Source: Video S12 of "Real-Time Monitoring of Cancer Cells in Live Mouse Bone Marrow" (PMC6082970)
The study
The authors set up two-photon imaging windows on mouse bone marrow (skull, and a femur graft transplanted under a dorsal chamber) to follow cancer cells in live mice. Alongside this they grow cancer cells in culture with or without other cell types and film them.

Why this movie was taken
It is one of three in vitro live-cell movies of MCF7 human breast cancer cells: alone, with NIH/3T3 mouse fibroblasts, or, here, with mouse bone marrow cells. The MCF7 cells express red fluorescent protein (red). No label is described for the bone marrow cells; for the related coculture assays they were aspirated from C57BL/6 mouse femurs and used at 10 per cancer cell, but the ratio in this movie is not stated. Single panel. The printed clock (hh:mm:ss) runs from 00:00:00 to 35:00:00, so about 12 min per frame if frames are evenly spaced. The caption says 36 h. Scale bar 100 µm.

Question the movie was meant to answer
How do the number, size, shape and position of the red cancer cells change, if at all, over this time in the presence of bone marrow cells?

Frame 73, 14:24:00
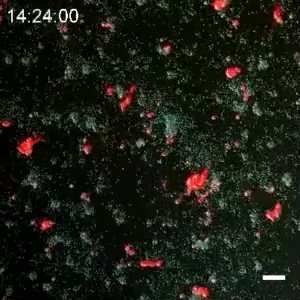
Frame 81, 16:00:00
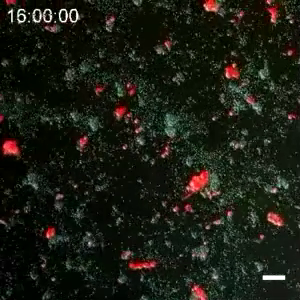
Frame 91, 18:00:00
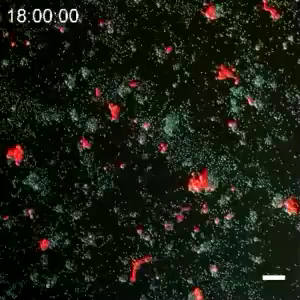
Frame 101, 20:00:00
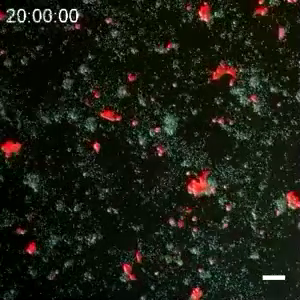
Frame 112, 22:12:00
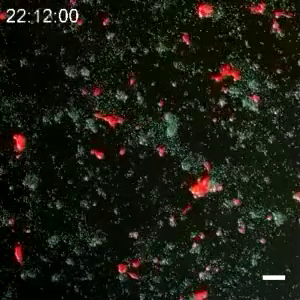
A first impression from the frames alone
A marrow cell patch stays against the central cancer island for about 15 h, then the island leaves it. Seen: from about 14:00 marrow-like material lies against the right or upper-right flank in almost every sampled frame (14:00-29:00), while the island changes shape, sheds a tail and a lobe, and stretches. At 30:00-31:00 it sits on top of the island. By 32:00-34:36 a gap has opened because the island moved down while the clump stayed nearly in place. This weakens the summary statement that no lasting partnership is clear. Inference: adherent myeloid or stromal cells may hold one flank, so that tails and arms tend to form on the free sides. Repeated replacement of cells in a crowded area could look the same.

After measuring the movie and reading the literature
Cancer cell island parks beside marrow clump, leaves
In one of 14 tracked cases, a moving island of breast cancer cells met a clump of mouse marrow that was there from the start, stayed against its edge for about 18 hours, then moved away while the clump stayed where it was.

The first reader saw marrow-like material stay on the right or upper-right flank of the central MCF7 island for about 15 h, after which the island moved off. The pixels confirm this for one island, 1 of 14 tracks. The proposed cause is untested, and the measurements across islands do not support it.

The island did not gather the patch. Position-time strips show a marrow clump near the same spot in every frame from 0 to 35 h, shifting left about 10 px (45 µm). The island travels: it starts about 130 µm away, merges with a neighbour, and stays within 4 px of the clump from frame 71 to 159, 17.8 h, then leaves downward until the gap is about 100 µm. Using only greenish pixels gives the same contact run, though around frames 111-128 the clump is smaller and mixed with pale red material, so continuity there is weakest.

The reader's refutation test was run. The right rim is at the 99th percentile of relocated rims, while left and lower-left are ordinary, and the excess is local. Shading and bleed are unlikely, since monoculture rims are flat. Away from the contact period the clump has the colour of other marrow clumps, and it stays behind, so dim cancer cells are unlikely.

Is the long stay more than chance? The other 13 tracks reach at most 25 frames of same-side marrow contact, against 84 here. Replaying this path at random places matches it in 0.7-2%, but the island was picked because it was striking; allowing for 14 tracks this is about 13%. Chance lodging remains a fair account.

Does contact hold the island? It was slowest in contact, about 5-6 µm/h in frames 73-111, but sped up to 9-13 µm/h while still touching. Islands are not generally enriched for marrow, and slowing with contact fails across window choices. The longest protrusion most often points upper-right, beside or over the patch (42 of 81 frames), against the idea that arms form on free sides. Marrow type and exchange of single cells cannot be judged: there are no labels, and one pixel is 4.5 µm.

The source paper uses this movie for restricted growth, showing only end-point stills and a fluorescence curve; its contact analysis is in vivo and single-cell. Contact effects of blood-forming cells on MCF-7 and time-lapse attachment and detachment of myeloma cells on marrow stroma are known. What is left is one well-measured docking and departure, of a familiar type and with no shown mechanism.

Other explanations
1. Chance lodging in a crowded area, 55% as a full account of the dwell. For: about 13% after allowing for 14 tracks; other islands unenriched; free clumps commonly persist (median 16 h from f71), though 27-34% of random or flipped starts also pass 15 h in that tracker; marrow texture field-wide still correlates 0.47 at 15 h. Against: 0.7-2% for this path alone.
2. Replacement of marrow cells at one crowded place. Not excluded: a marrow cell is about 2 px. The aggregate persists; its membership is unknown, least certain at f111-128.
3. Dim or non-fluorescent MCF7 rather than marrow, 10%. For: Video 10 contains dark cancer cells; R/G rises to 1.05 at f111-128. Against: patch is separate at frame 1, does not leave with the island, and its R/G and B/G lie within the 5-95% range of other free clumps in 4 of 4 frames tested outside contact.
4. Shading, colour bleed or drift, 3%. Monoculture rims are flat on all sides (0-2.4 grey levels); other islands show no right-side excess in f71-150 (0.50), though a mild one after f150 (0.64).
5. Patch holds one flank so arms form on free sides, 10%. Against: longest protrusion in f71-151 points upper-right, beside or over the patch, in 42 of 81 frames; left 18, up 8, lower-left 7.

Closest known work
Nearest, PMC6082970 itself (opened): sustained contact of MCF7-RFP with myeloid cells in living marrow. Same cells and broad idea; in vivo, single-cell, no island arriving and leaving.
PMC9688235 (opened, passages): RFP-tagged MCF-7 with live haematopoietic cells including mouse marrow cells; direct contact changes shape and attachment over 2 weeks. Same pairing; no hour-scale contact tracking in passages read.
PMC11057410 (opened, passages): 63 h time-lapse of myeloma cells attaching to and detaching from human marrow stromal cells. Same kind of event; other cancer, mostly single cells.
PMC10483614 (opened, passages): cancer clusters migrate and merge in 3D gels; no marrow.
PMC11645149 (opened, passages): MCF7-marrow stromal contact changes gene expression and protein transfer; no island dwell in passages read.
PMC9184589 (abstract only): macrophage-driven detachment of luminal breast cancer clusters.
Left as new: one MCF7 island's 17.8 h stay at, and departure from, a pre-existing marrow clump.

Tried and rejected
Drift, splices, shading and colour bleed as causes. Marrow enrichment around islands in general: none. Speed-contact law: weak, window-dependent, no window significant. Arms away from the patch: not so. Long dwell in other tracks: 0 of 13. Clump lifetime as proof of identity: rejected, 27% of random and 34% of flipped starts also last 15 h. Tracker for a second stationary clump did not lock on it, not used. First automatic scale-bar reading failed, redone. Contact start first read as f64 from isolated frames; the unbroken run is f71-159.

